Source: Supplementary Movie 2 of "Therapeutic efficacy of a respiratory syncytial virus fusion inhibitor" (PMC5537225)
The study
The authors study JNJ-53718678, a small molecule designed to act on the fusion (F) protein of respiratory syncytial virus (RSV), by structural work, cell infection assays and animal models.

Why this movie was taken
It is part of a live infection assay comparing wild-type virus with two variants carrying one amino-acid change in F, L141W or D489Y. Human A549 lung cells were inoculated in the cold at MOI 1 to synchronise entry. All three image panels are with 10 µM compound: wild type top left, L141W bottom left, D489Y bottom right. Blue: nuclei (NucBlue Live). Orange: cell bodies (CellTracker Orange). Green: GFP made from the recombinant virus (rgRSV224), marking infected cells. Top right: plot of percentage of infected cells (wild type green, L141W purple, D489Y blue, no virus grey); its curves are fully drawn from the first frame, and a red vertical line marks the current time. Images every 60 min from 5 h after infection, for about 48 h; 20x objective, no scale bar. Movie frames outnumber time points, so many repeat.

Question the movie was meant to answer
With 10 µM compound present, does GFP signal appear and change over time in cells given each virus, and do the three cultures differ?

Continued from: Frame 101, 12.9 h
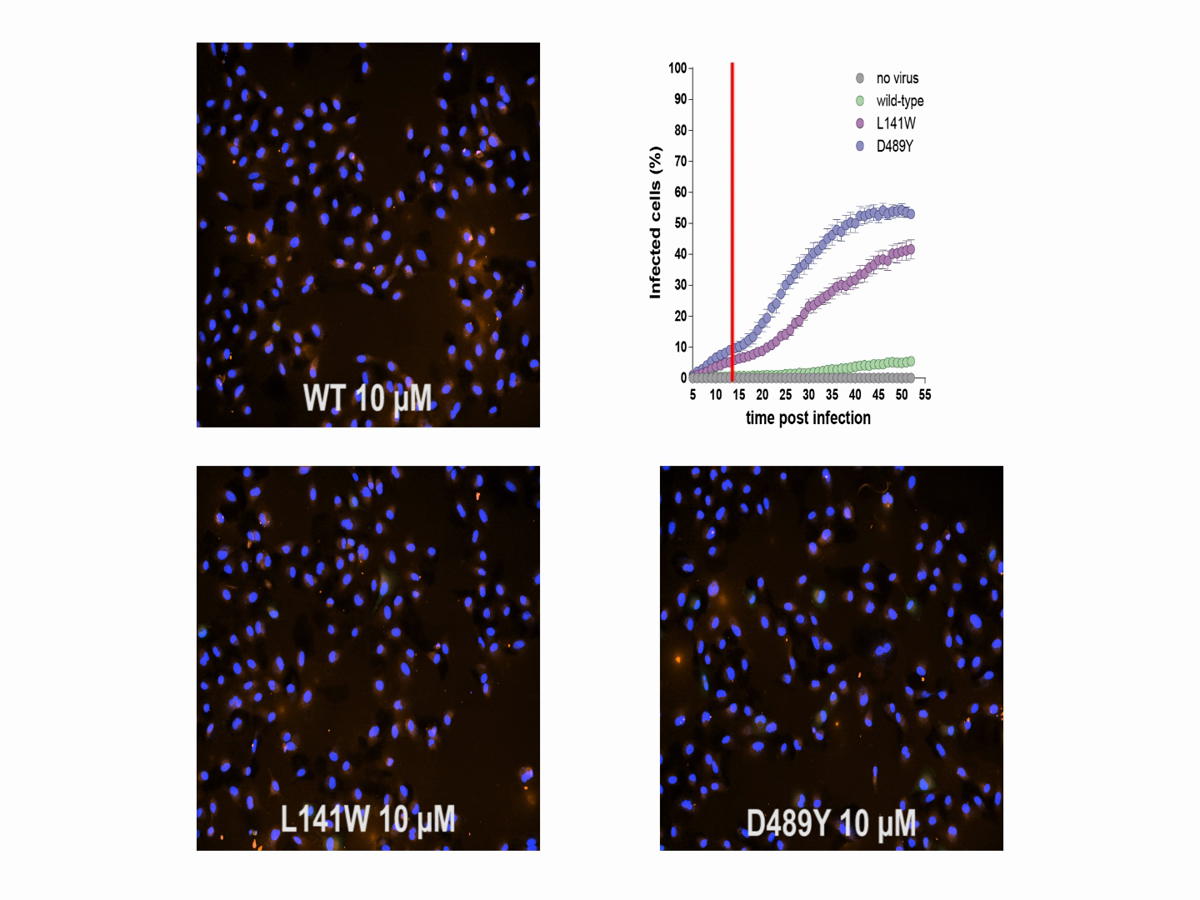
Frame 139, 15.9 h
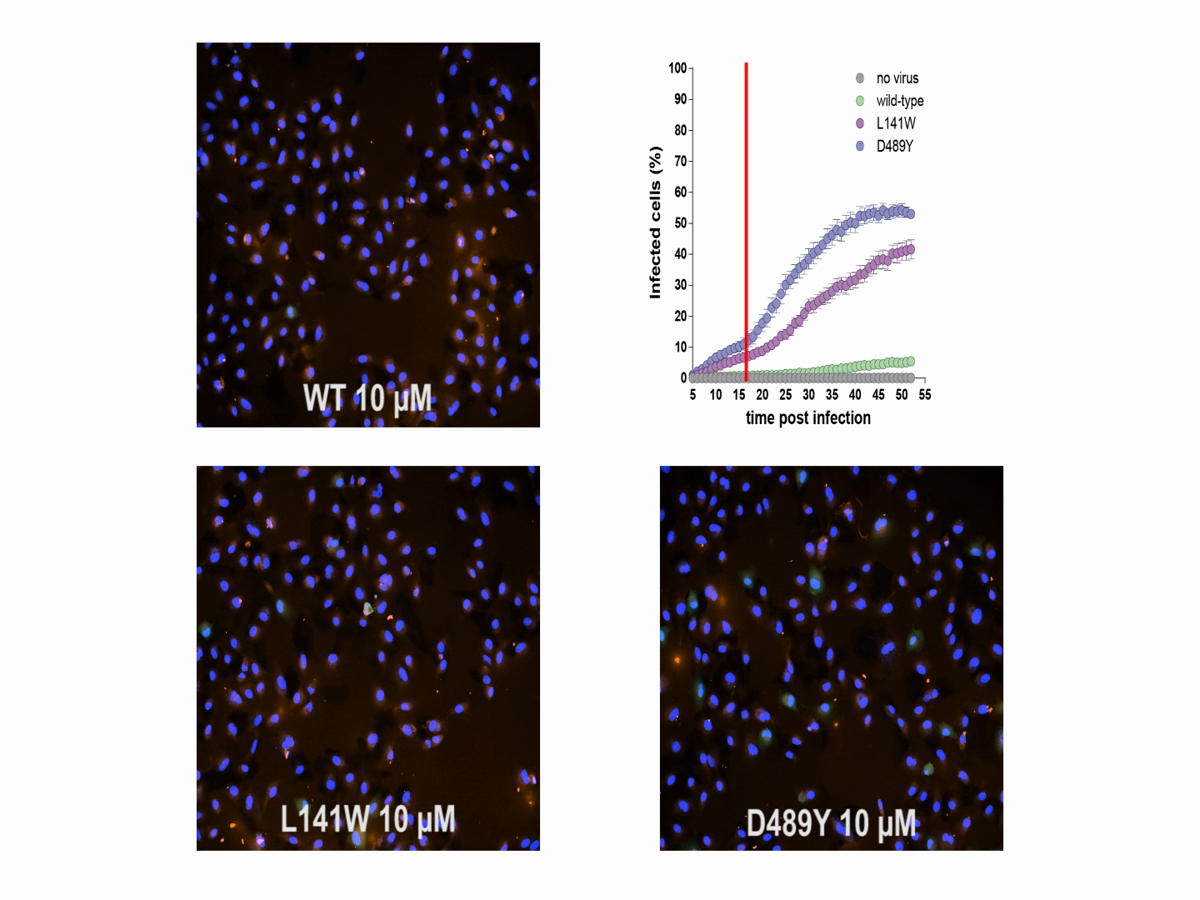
Viral gene expression is building up in the variant-infected cells, most clearly with D489Y. There, the dim cells of 12.9 h have become about fifteen scattered cells with GFP spreading around the nucleus into the cytoplasm, as expected if the polymerase keeps transcribing genomes that F delivered despite the compound. The positives are scattered rather than clustered, so most are probably still first-round infections, though early spread cannot be excluded.

The first infected cells are also failing. In L141W, the elongated GFP cell of the central cluster is gone by about 14 h, and a compact, bright body rich in GFP and CellTracker lies close to its place and persists to 16 h. That is most simply the same cell rounded up; two hours or more without daughters favours dying over dividing. Low in the D489Y culture, a spread GFP cell shrinks between 15 and 16 h to a small, ragged body. L141W has about eight positives in all, mostly fainter.

In the wild-type culture, one cell at the edge of the central gap gains a faint GFP tint by about 15 h that persists, possibly a rare breakthrough. The plot agrees: near 17 h, about 12% for D489Y, 7% for L141W and about 1% or less for wild type.

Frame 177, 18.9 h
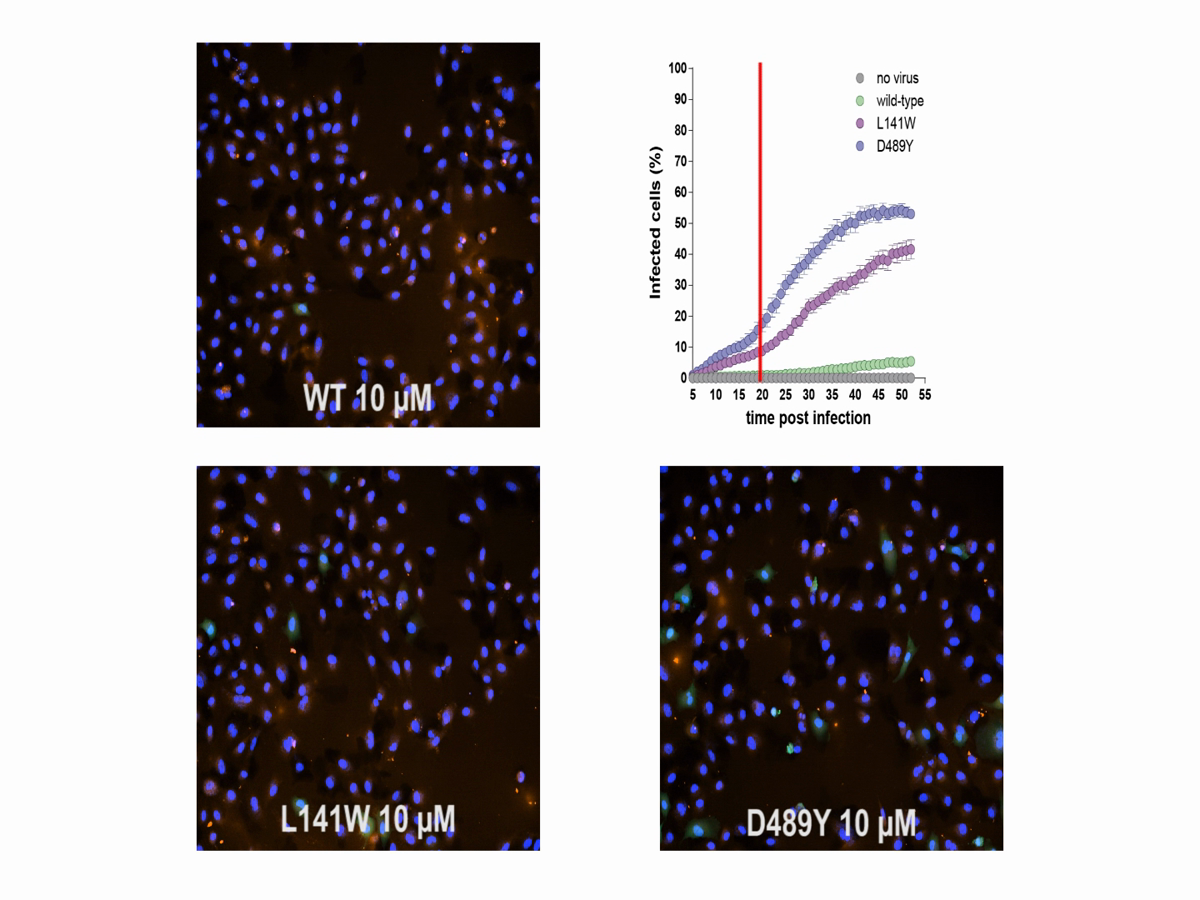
Infected cells are now amassing viral gene products fastest with D489Y, where nearly twenty show GFP. In several, it fills whole spread or elongated cell bodies instead of a faint perinuclear zone, as expected if the polymerase keeps transcribing genomes delivered despite the compound. L141W has about nine mostly weaker positives, including one elongated cell left of the central cluster. The faint wild-type cell beside the central gap has persisted and brightened, strengthening the case for rare breakthrough.

Several D489Y cells rounded into compact, bright bodies, then became smaller and more irregular or vanished, and L141W's earlier compact body disappeared. Death with detachment is likely, though no death marker is shown.

At the right edge of the D489Y culture, a large GFP-filled body with several nuclei has come into view. The clump of nuclei seen there from the start makes it uncertain that infection created this one.

Near 19–20 h, the counts are about 16% for D489Y, 8–9% for L141W and 1% for wild type. D489Y's curve has steepened since about 17 h, which fits early spread, as progeny appear from about 12 h in A549 cells in other work (PMC5142808). Late first-round cells crossing detection could add to it.

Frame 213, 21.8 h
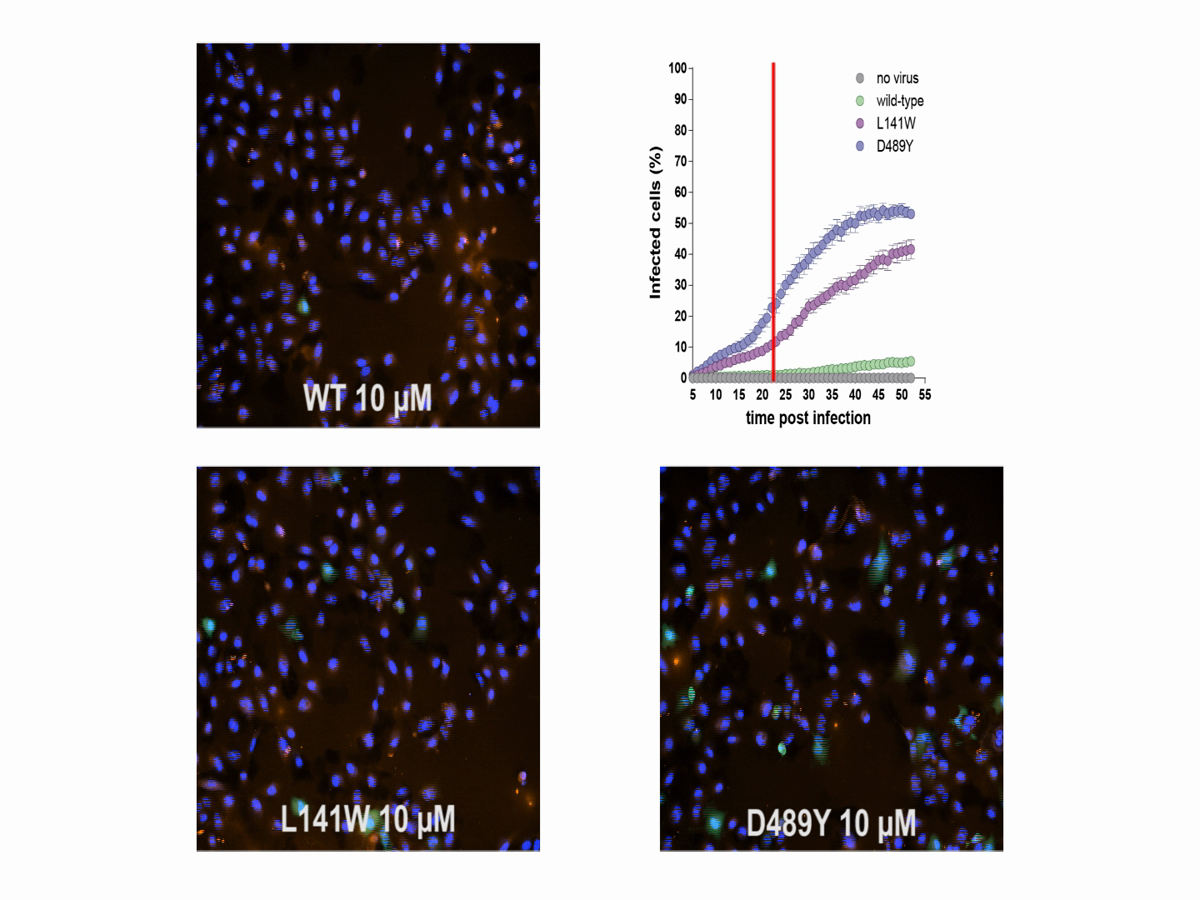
A D489Y-infected cell fuses with its neighbour, showing F at work between cells despite 10 µM compound. The crescent-shaped GFP cell crawls against a GFP-negative cell with two nuclei, and between 19 and 20 h its GFP abruptly dims to about half its peak and appears in that neighbour too. By 21 h the two are one broad, evenly filled body with all the nuclei gathered together. Shared and diluted GFP means their cytoplasms joined, best explained by newly made F at the infected cell's surface springing into the neighbour's membrane.

D489Y infection is also spreading: several neighbouring cells near the right edge now carry GFP. The large multinucleate body at that edge lost its GFP between 19 and 20 h while its nuclei stayed, as when a dying cell's membrane leaks. The compact bright cell above the lower gap remains.

L141W gains GFP more slowly, with a new positive right of the central cluster and a brighter cell at the left edge. Wild type still shows essentially its one breakthrough cell.

Near 22–23 h, D489Y has reached about 23%, L141W about 11% and wild type about 1%. D489Y's faster rise and adjacent positives favour a second round. The striped nuclei are interleaved images, not divisions.

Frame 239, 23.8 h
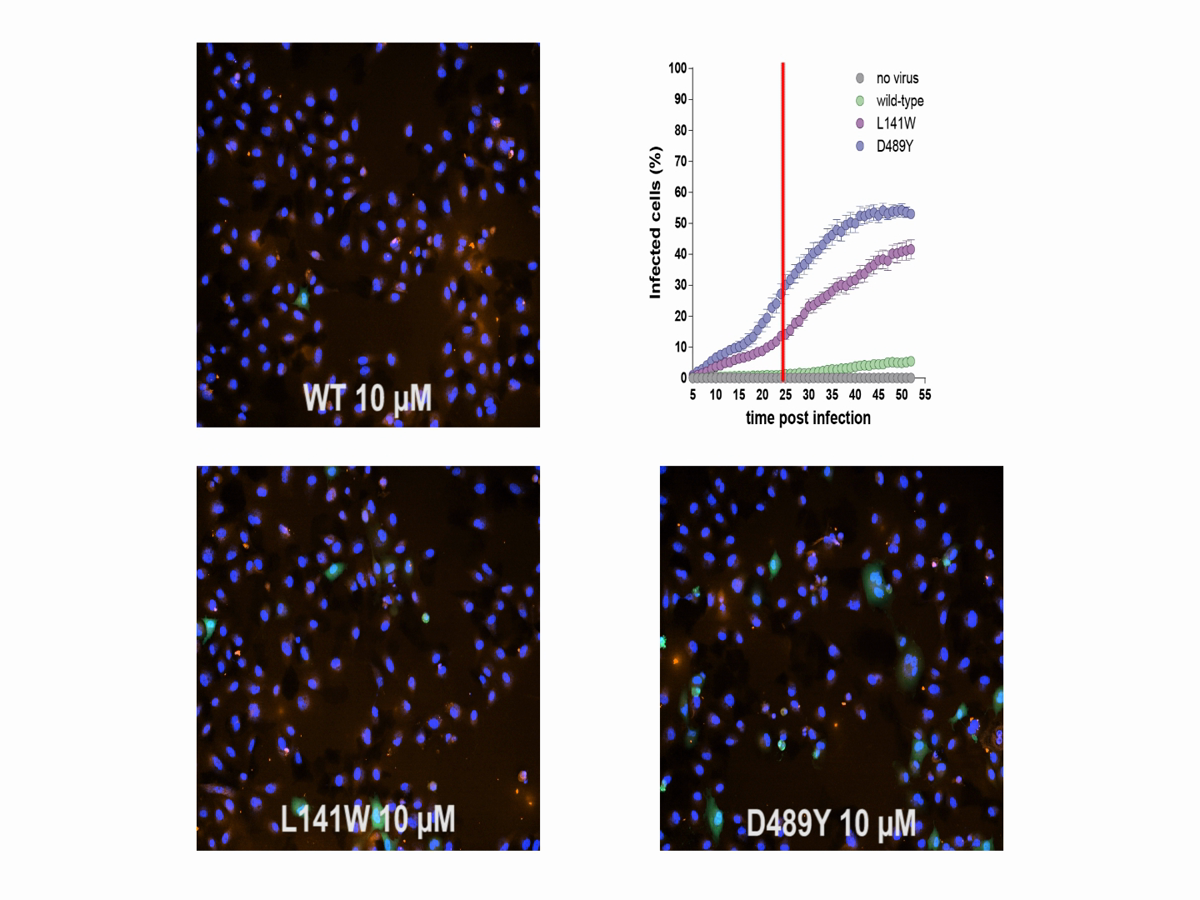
D489Y-infected cells keep drawing neighbours into syncytia. The body made by fusion at about 20 h now shows a rosette of several nuclei in one GFP haze. Above it, a cell that was a GFP spindle at 22 h had a second GFP-bright nucleus against it at 23 h and by 24 h is a broad, GFP-filled body enclosing a tight group of nuclei, with a thin strand toward the lower body. This is probably a second fusion, though overlapping cells could look similar and no membrane label settles it. Newly made F thus seems able to spring at the cell surface despite 10 µM compound.

In L141W, the elongated cell left of the central cluster broke into a small clump at about 22 h and is gone by 23 h, probably dead. The positive cell right of the central cluster has rounded into a small bright body, dying or preparing to divide, while another near the cluster spreads and brightens. Wild type still has one clear positive, with no visible spread to its neighbours.

Near 24–25 h, infected fractions are about 27–28% for D489Y, 13–14% for L141W and 1% for wild type, so the variants keep pulling away.

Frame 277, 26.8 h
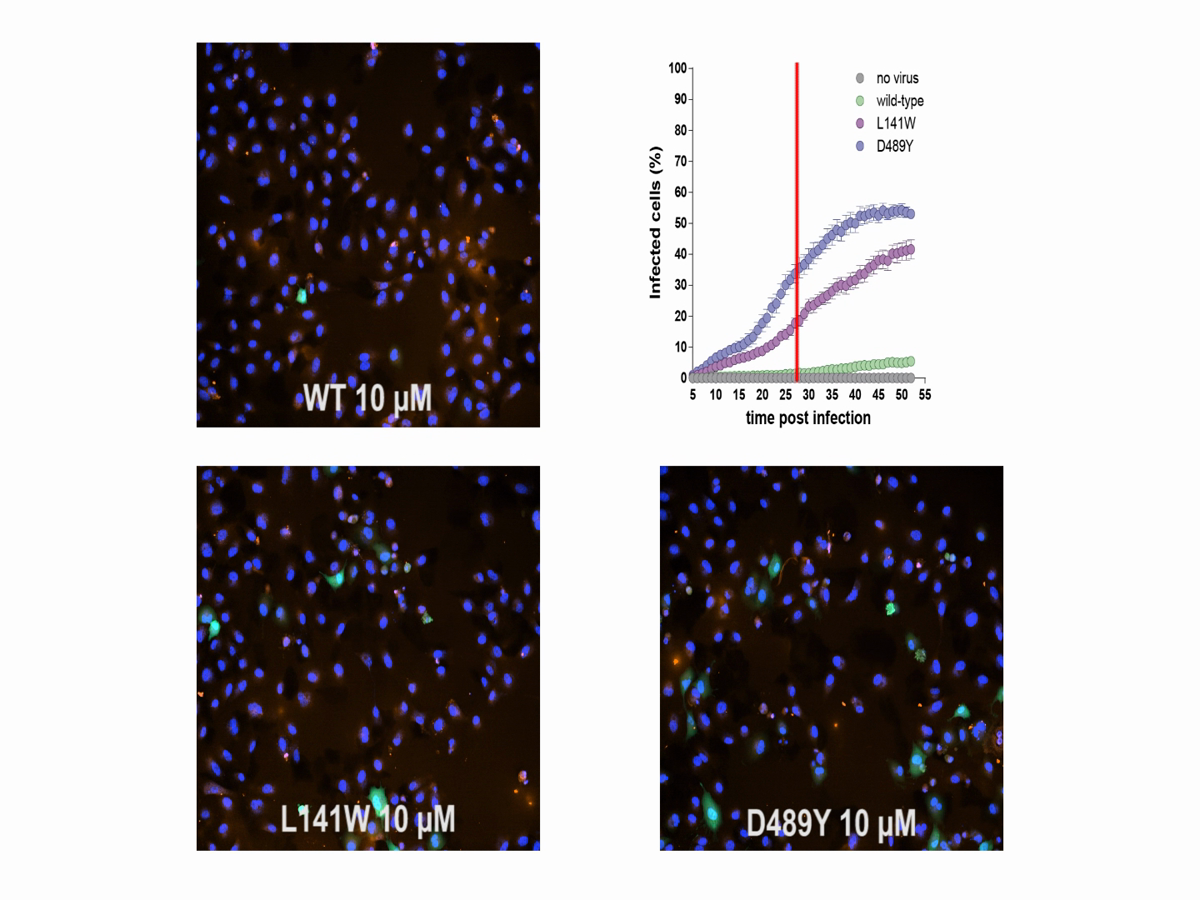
The two large D489Y-infected syncytial bodies are collapsing, probably dying. The lower one, formed by fusion, contracts first, by about 25 h, into a narrow body joined to its neighbour by a thin strand. The upper one follows about an hour later. Both are now small, ragged, GFP-bright clumps without clear separate nuclei, and the upper clump has shifted position, as if poorly attached. The lower body lasted only about five hours after fusing. In other work F-driven syncytia go with sloughing of infected cells (PMC3749528), but single infected cells shrink similarly here, so fusion need not be what kills them.

The lone bright wild-type positive also contracts into a compact, brighter body, probably concentrating its existing GFP; its neighbours remain dark, though a separate cell low in the culture, below the gap, begins to show a faint tint. In L141W, positives increase around the upper central cluster, while the earlier rounded cell stays compact and becomes irregular, favouring injury over division.

Near 27–28 h, D489Y reaches about 34%, L141W 18% and wild type 1–2%, so newly detected infections outpace any losses.

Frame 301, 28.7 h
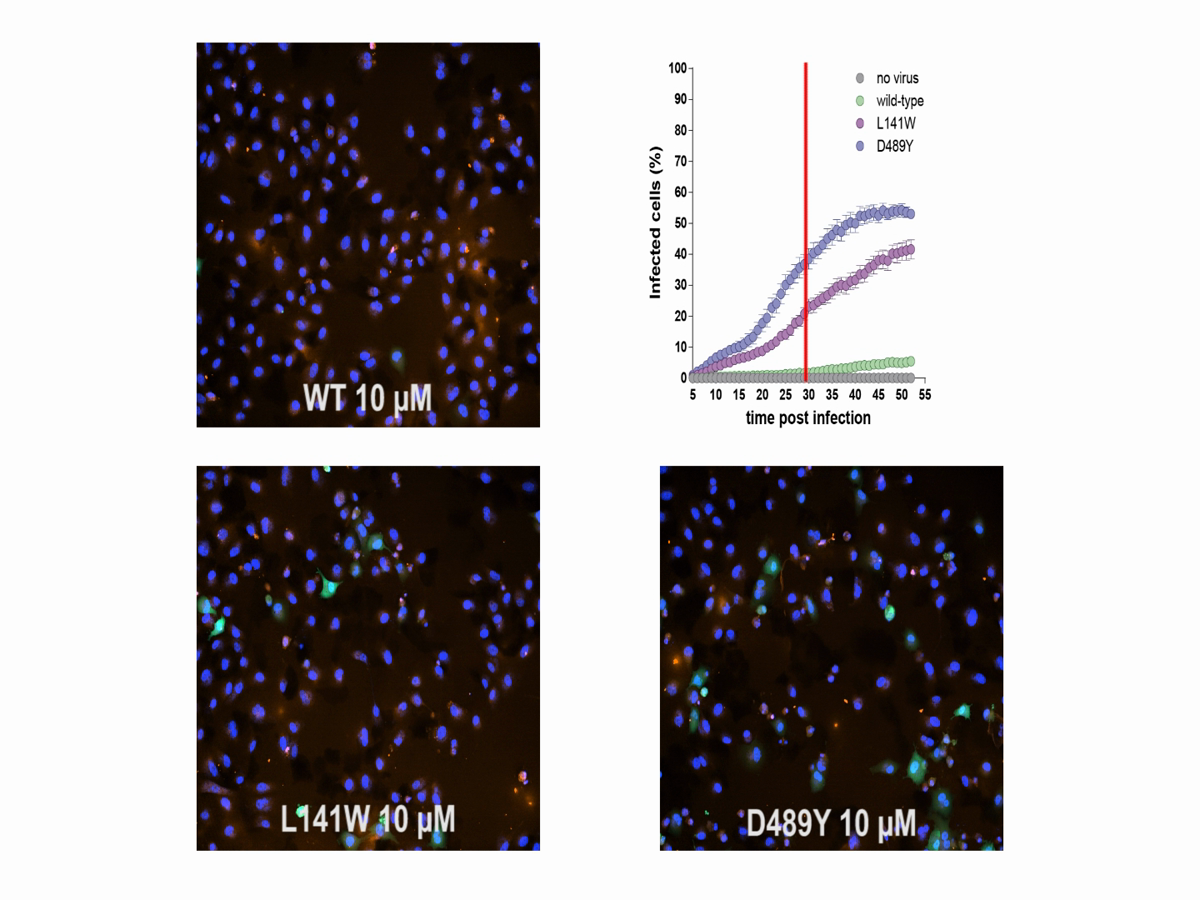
Infected cells are now being lost even as infection spreads through the variant cultures. Near the lower left of the D489Y culture, a broad GFP-filled cell breaks within one hourly step into a cluster of bright fragments, which are no longer evident an hour later. Blebbing and detachment, as in apoptosis, is the likely reading. The earlier ragged bodies near the right side stay compact, with smoother outlines, and have not spread again. At the lower right, neighbouring cells keep or gain GFP, consistent with local spread.

In L141W, the bright cell near the upper cluster has extended pointed processes while staying GFP-rich, so heavy viral expression does not immediately stop shape change. The irregular rounded cell right of that cluster has lost its visible GFP.

The lone wild-type positive vanishes after contracting, probably by detaching; its neighbours stay dark, so it left no visible secondary focus. Only faint GFP appears at the left edge and low in that culture. Near 29–30 h, D489Y is about 38%, L141W 22% and wild type 2%.

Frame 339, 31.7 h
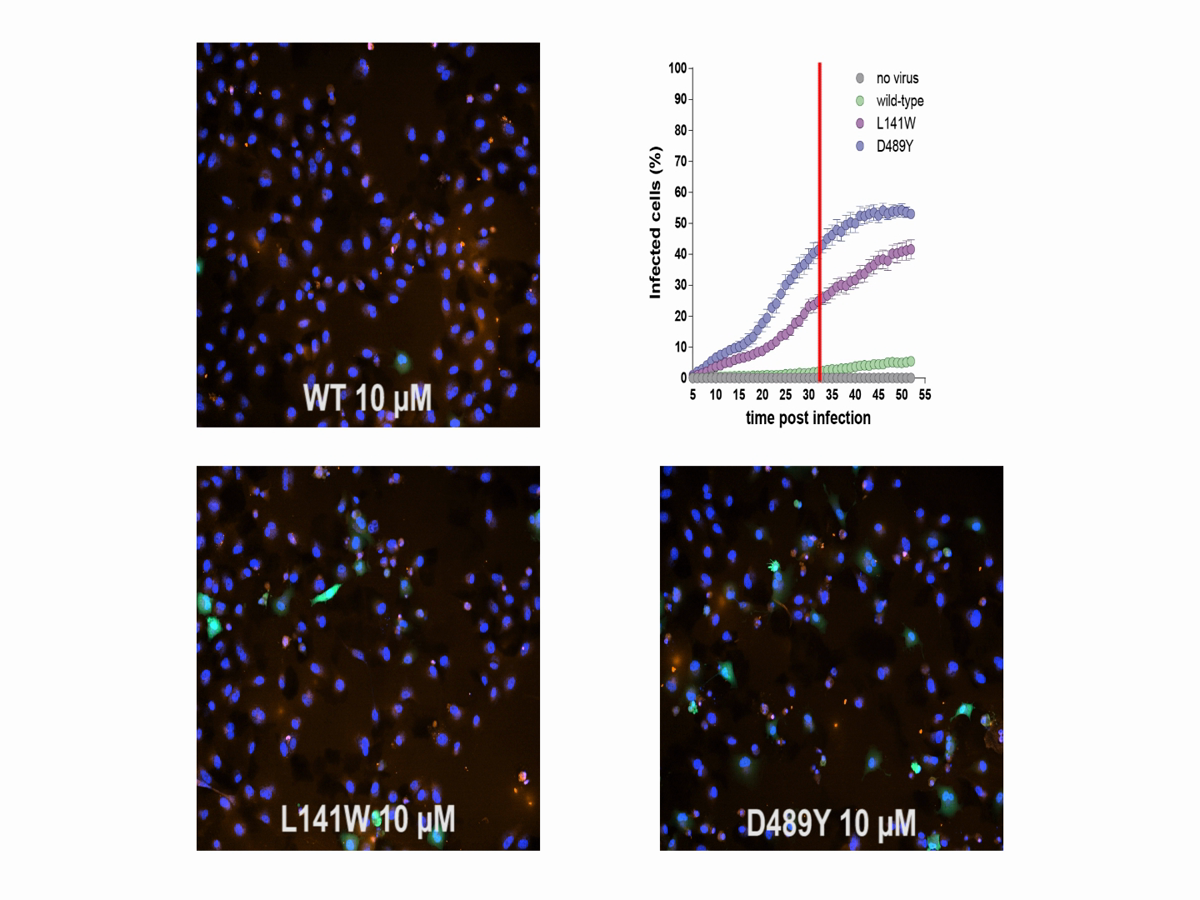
Cell loss is catching up with viral spread in the D489Y culture. Within the last hourly step, two broad GFP-filled bodies, one upper left and one lower right, contract into small, bright, ragged clumps, after holding their spread shape for hours. Such an abrupt collapse suggests cytoskeletal failure and blebbing as the cells die, concentrating existing GFP rather than making more. The compact GFP-bright cell above the lower gap also fades from view, probably by leaking or detaching. Meanwhile a newly bright, spread cell appears on the left, and fainter GFP extends among cells near the top, so new infections still replace losses.

In L141W, the pointed bright cell stretches into a spindle without collapsing, and GFP strengthens at the left edge. Wild type's faint low cell brightens, a second breakthrough with dark neighbours; its late onset could reflect slow expression or later infection.

Near 32–33 h, D489Y is about 42%, rising more slowly, L141W 25% and wild type 2–3%. Cell death and fewer uninfected targets could both slow D489Y.

